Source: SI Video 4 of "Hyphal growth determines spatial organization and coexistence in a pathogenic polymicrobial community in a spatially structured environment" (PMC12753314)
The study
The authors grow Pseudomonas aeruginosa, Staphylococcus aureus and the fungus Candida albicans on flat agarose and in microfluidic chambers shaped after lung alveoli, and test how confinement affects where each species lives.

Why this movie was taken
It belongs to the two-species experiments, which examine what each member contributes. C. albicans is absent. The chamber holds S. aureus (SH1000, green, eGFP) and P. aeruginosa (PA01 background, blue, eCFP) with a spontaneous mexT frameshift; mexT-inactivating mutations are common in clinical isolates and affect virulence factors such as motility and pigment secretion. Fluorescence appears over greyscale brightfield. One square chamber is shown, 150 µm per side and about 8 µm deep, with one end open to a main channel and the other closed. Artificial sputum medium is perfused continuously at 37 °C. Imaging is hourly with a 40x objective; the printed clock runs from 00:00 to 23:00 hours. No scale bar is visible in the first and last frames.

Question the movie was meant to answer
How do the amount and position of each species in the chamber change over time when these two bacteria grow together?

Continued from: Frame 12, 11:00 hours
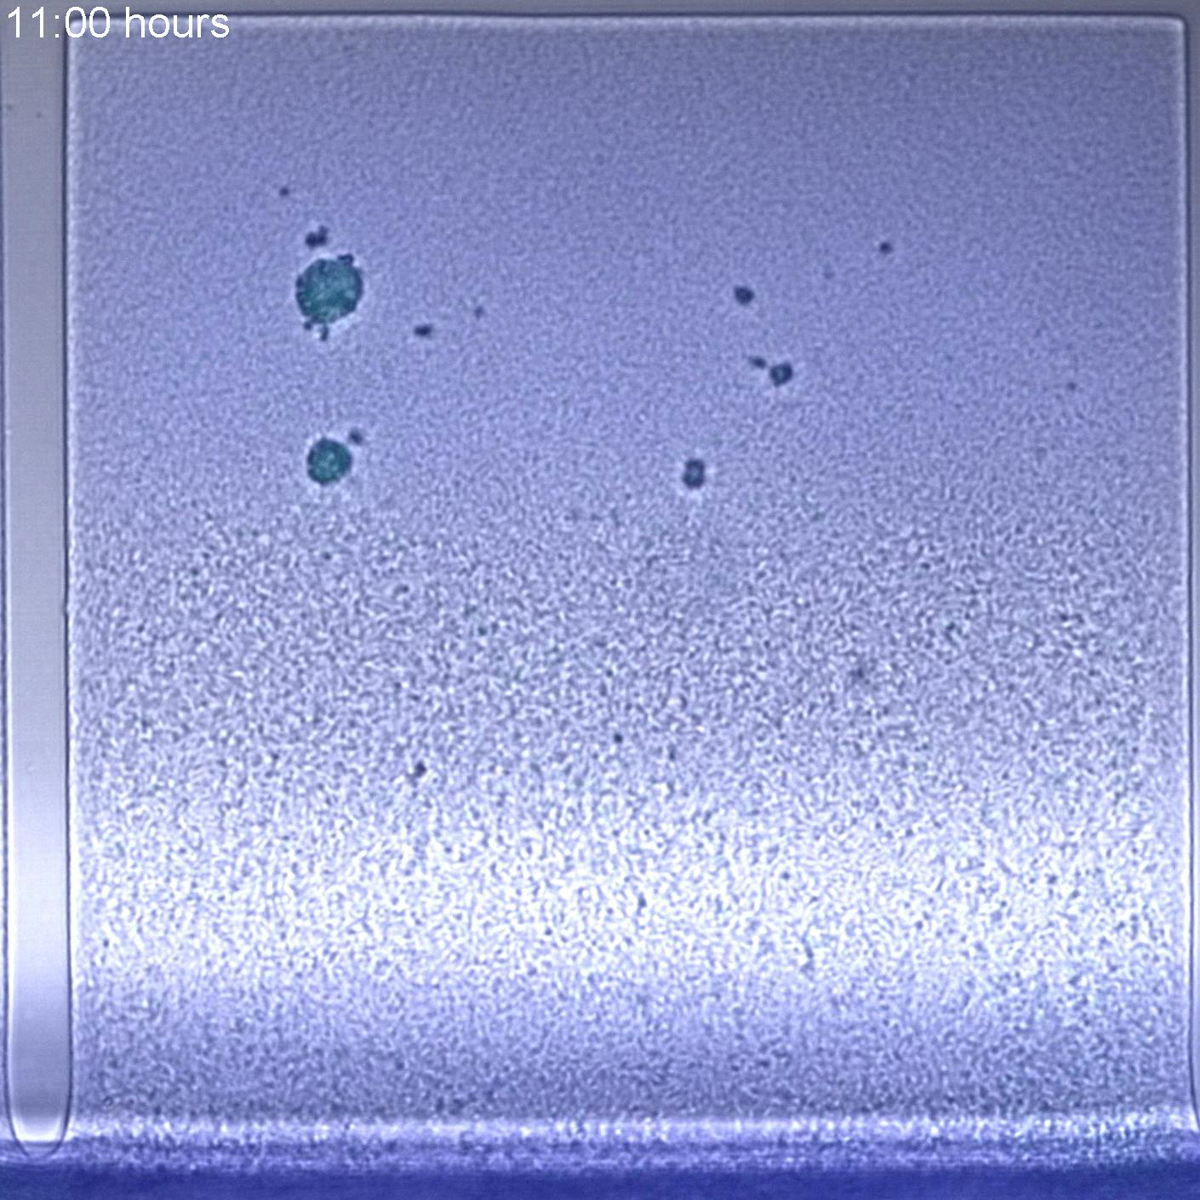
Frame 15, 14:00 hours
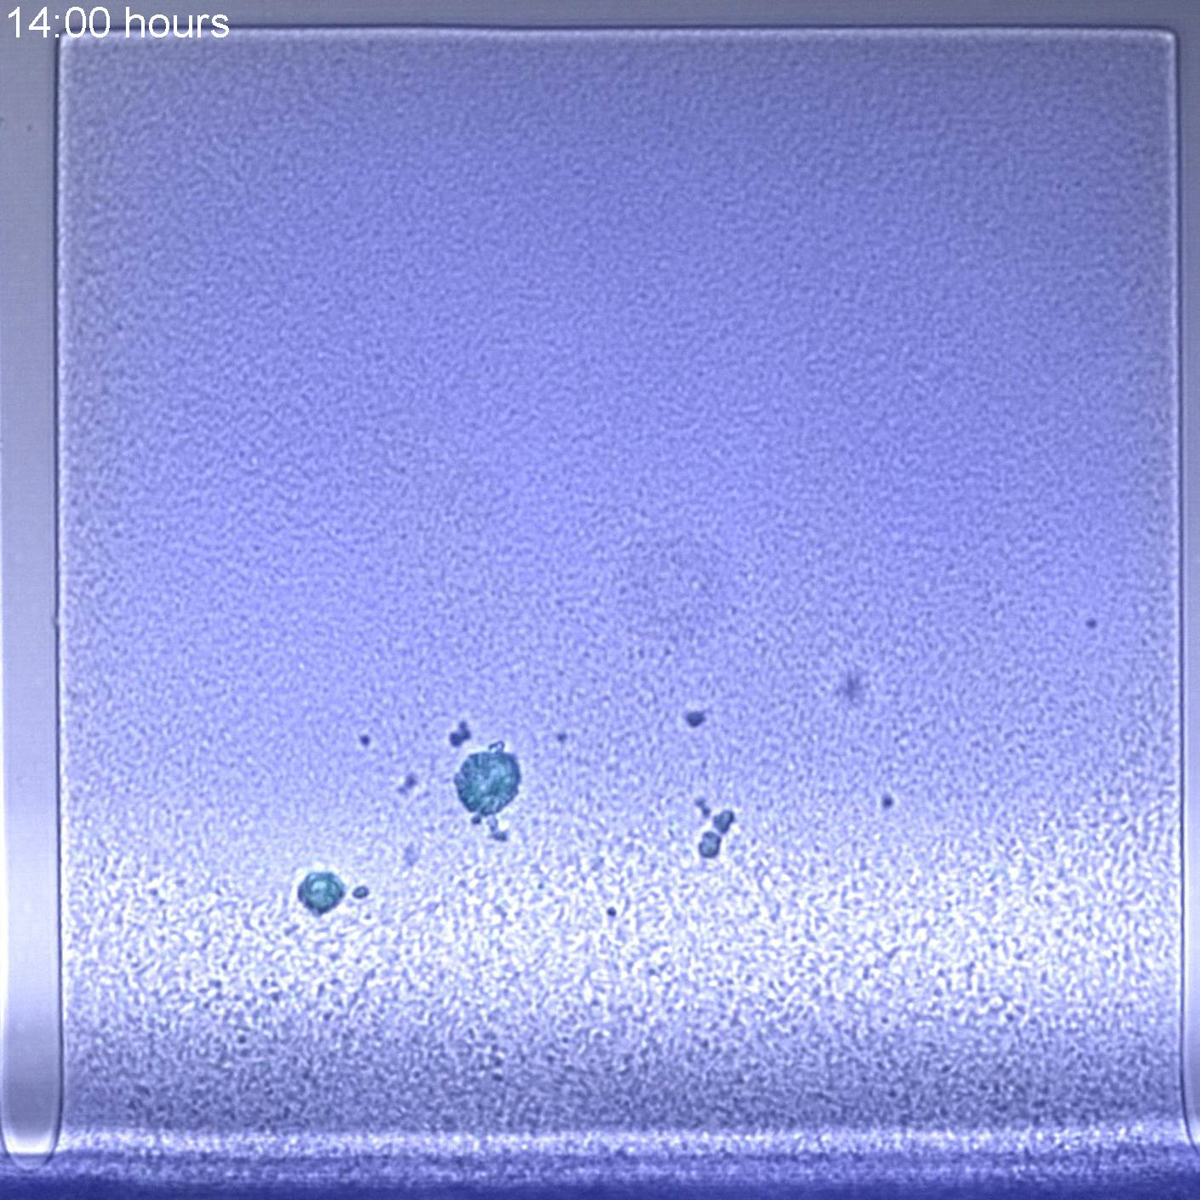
*P. aeruginosa* growing at the closed end is now pushing the chamber's contents toward the mouth, and the inert-looking *S. aureus* clumps serve as tracers. In the first hour, clumps at different depths each increased their distance from the closed end by roughly 40%, as expected if rods behind them expand fairly evenly. The mid-depth clumps, which had stood still, set off as the fine-textured zone reached and passed them. This supports the idea that growth is first absorbed by compaction and is transmitted as outflow once the rods are tightly packed.

Over three hours the largest clump travelled about 65 µm and drifted inward. Clumps farther ahead slowed, so the right-hand ones bunched together. Rods nearer the mouth may be loose enough to slip past them or leave without carrying them along.

The fine-textured zone has spread with this movement to about two-thirds of the depth, and eCFP has risen there, consistent with denser packing or more reporter per rod. The clumps keep weak eGFP but not visible growth, leaving *S. aureus* as cargo headed for export.

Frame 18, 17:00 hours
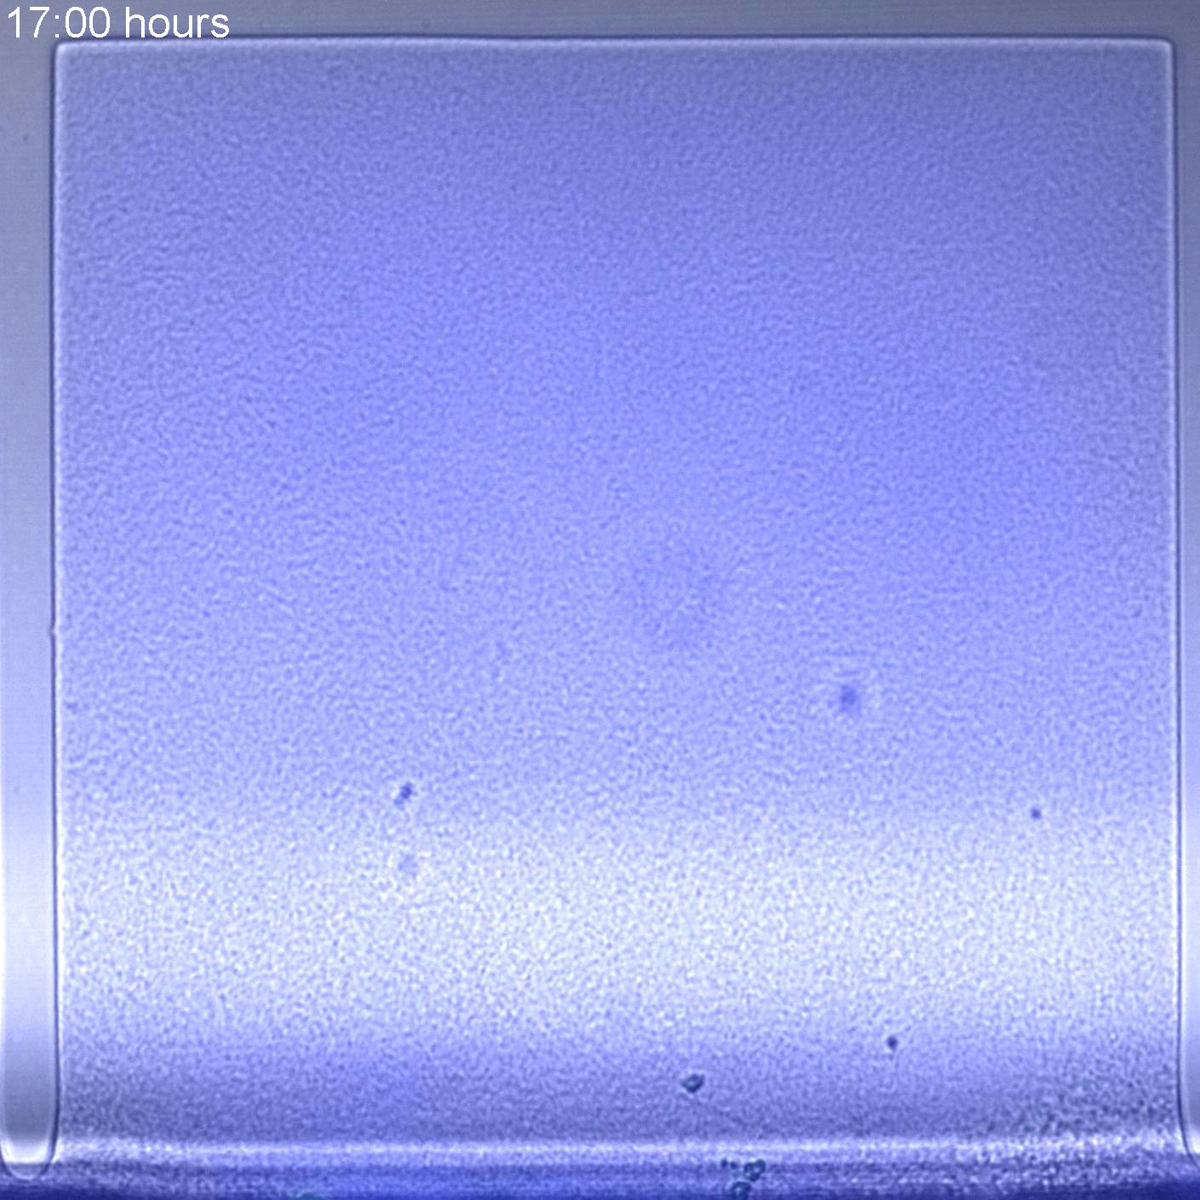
*P. aeruginosa* has now evicted nearly all the remaining *S. aureus*. Both large clumps rode mouthward without visible growth, stood just inside the mouth at 16 hours and were gone at 17. A smaller pair had just reached the channel edge, leaving only a few small particles behind. Export rather than lysis best explains the loss, because the clumps were intact when last seen.

The flow was uneven. The largest clump moved about 25 µm in the first hour and 15 µm in the second, while a speck near the right wall moved less than 10 µm per hour, perhaps from wall drag. Distances from the closed end rose only about 10–25% per hour, so rod growth has probably slowed since 12 hours as nutrients become limiting. A few dark spots never moved; they are probably stuck to the chamber.

The fine-textured zone advanced first along the centre, leaving coarse rods beside the walls, then reached nearly the whole mouth. That suggests packed rods were carried outward, though changing cell state could contribute.

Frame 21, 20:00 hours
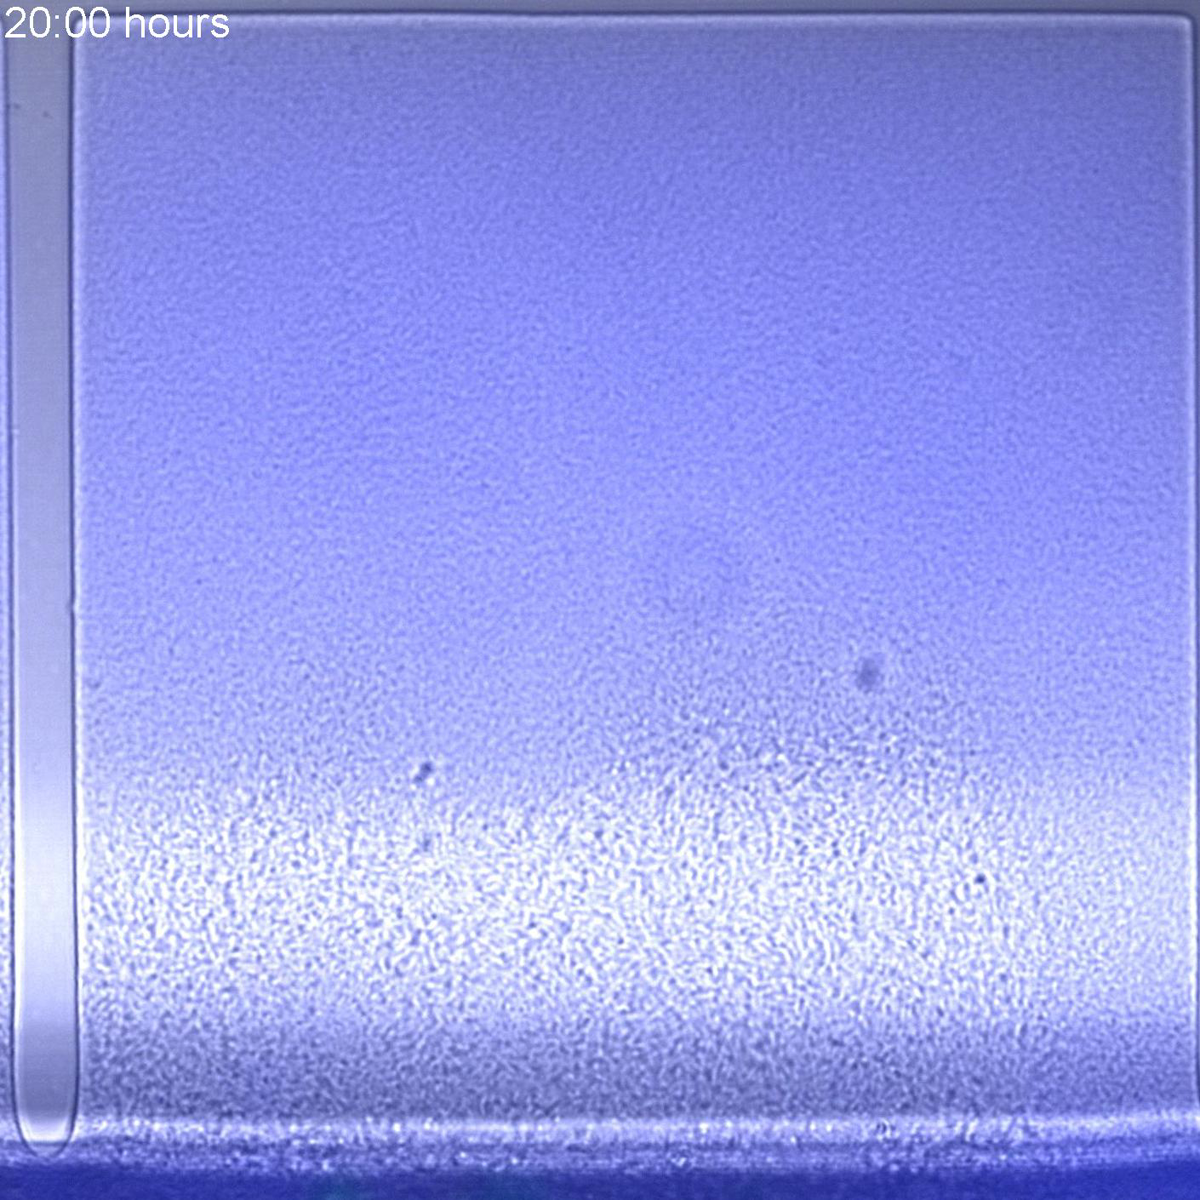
*P. aeruginosa* now has the chamber essentially to itself, but its packed population has loosened near the mouth. The last *S. aureus* clump at the channel edge was gone by 18 hours, completing the eviction. Fine-textured rods then filled the whole depth, with eCFP strong even at the mouth.

Within the next hour, coarse texture reappeared over roughly the outer 40%, reaching deepest right of centre and least along the right wall. It persisted to 20 hours without advancing, while eCFP near the mouth weakened. This suggests fewer, looser rods there, perhaps after packed cells were shed or regained motility in better-supplied medium. A focus change may exaggerate the contrast. The texture spread inward against the outflow, so the fine zone's earlier arrival at the mouth was not a permanent takeover.

The speck near the right wall moved about 7 µm mouthward in the first hour, then only 2–3 µm per hour while drifting inward. Slower growth, or loose rods slipping past it, would explain this.

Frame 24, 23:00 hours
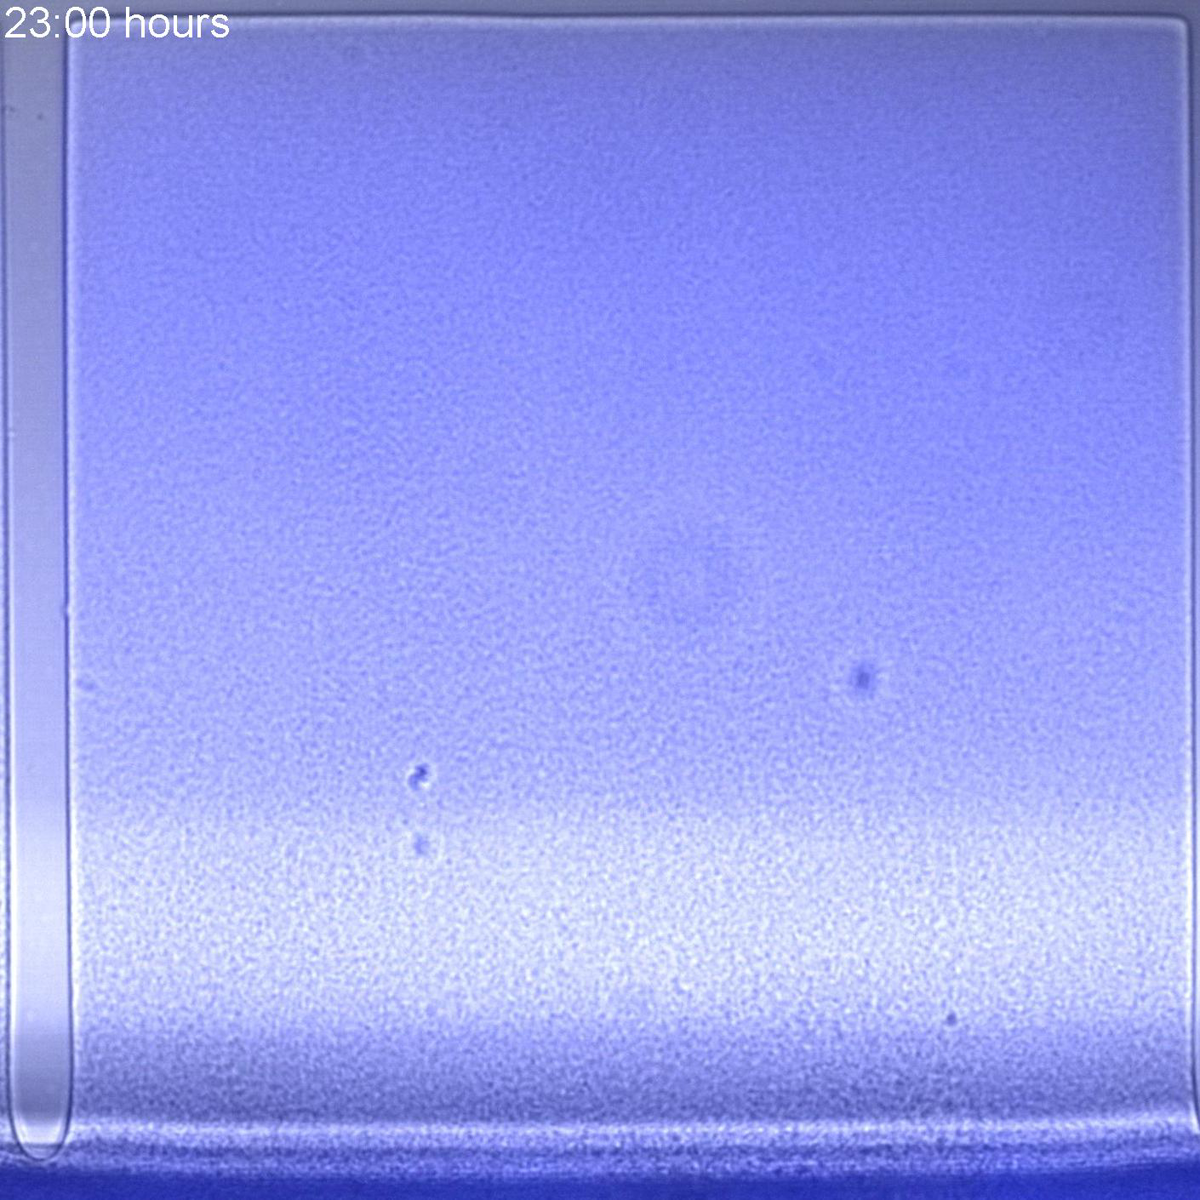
*P. aeruginosa* has repacked the mouth region and ends the movie filling the chamber, so the loosening was only temporary. Coarse texture shrank first along the side walls and at its deep edge, lingered near the mouth, and was almost entirely replaced by fine grain by 23 hours. Rods growing deeper inside probably refilled the loose zone, although renewed growth or settling near the mouth could contribute.

The moving speck supports continued growth from behind: it travelled mouthward about 4, 6 and then 8 µm per hour, while the stuck spots stayed put. Its acceleration as the rods packed together favours the earlier idea that loose rods had slipped past it, rather than slowing growth alone. Its distance from the closed end now rises only about 4–6% per hour, far below the early takeover rate, suggesting that growth is slow but has not stopped.

No *S. aureus* eGFP is evident in the chamber, so neither regrowth nor recolonisation is visible. Without single-species controls, this movie cannot separate competitive displacement from chemical inhibition.

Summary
The chamber works largely as a growth-driven conveyor: dividing cells push neighbours toward the only exit, so lineages at the closed end can displace those ahead. Both species were probably seeded together at 0 hours, densest toward the mouth. *S. aureus* grew as clumps that merged by 3 hours and closed nearly all gaps by 4, then advanced almost to the mouth by 5. Meanwhile a strip poor in cocci, probably packed rods, formed along the side walls and closed end, while *P. aeruginosa* eCFP rose throughout the chamber, including within the coccus sheet. From 6 to 7 hours the sheet was squeezed into lobes and a central stream. From 7 to 8 hours most remaining eGFP vanished while clumps drifted back inward, so outflow alone cannot explain the collapse. *P. aeruginosa* then refilled the chamber from the closed end. Once packed, it carried the remaining probable *S. aureus* aggregates mouthward; the large ones had left by 17 hours and the last by 18. It loosened near the mouth at about 19 hours and repacked by 23.

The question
The movie answers this partly: the sequence is clear, but amounts and mechanism are not. *S. aureus* rises first, occupying most of the deep and central chamber at 3–5 hours. *P. aeruginosa* is clearest near the mouth at 3 hours; by 4 its eCFP is nearly even across the chamber, so its position inside the sheet is unresolved. It takes over by 8 hours; at 11:00 only weakly fluorescent clumps of *S. aureus* remain, and at 17:00 the last are at the mouth. By 23:00 *P. aeruginosa* fills the chamber and no *S. aureus* eGFP is evident. Starting proportions are unknown because eCFP is not evident at 0 hours. Signal is not cell number, and one chamber cannot show reproducibility. In a companion movie with *P. aeruginosa* lacking the mexT frameshift, *S. aureus* still dominated at 21 hours, but seeding was far sparser, so the difference cannot be assigned to mexT.

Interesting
1. The *S. aureus* sheet loses most of its eGFP between 7 and 8 hours while nearby clumps move back toward the closed end, deep eCFP falls and packing coarsens. This could be lysis or dispersal by infiltrating rods rather than eviction. The mismatch with outflow is clear; the cause is uncertain, and falling oxygen may contribute. Test with minute-interval imaging, a lysis dye, an oxygen sensor, and non-motile or LasA-deficient rods.

2. Compact clumps grow while the sheet vanishes, the larger from about 5 to 8 µm between 6 and 8 hours, then stall at about 9 µm and leave apparently intact (11:00, 17:00). Aggregation may protect cocci from infiltration or lysis, and exported clumps might seed new sites. Persistence is clear; viability is unknown. Test with viability dyes, recovery in fresh medium, and adhesion mutants.

3. *P. aeruginosa* shifts between coarse and fine texture after winning, and the flow shifts with it: mid-depth clumps start moving only as fine packing reaches them (11–12 hours), and a speck stalls when the mouth region loosens (19 hours). Packed rods may transmit growth as outflow while loose ones absorb it. The association is clear, but its cause is uncertain and focus may contribute. Test with confocal stacks, tracer beads, growth-rate reporters, and altered nutrient or oxygen supply.

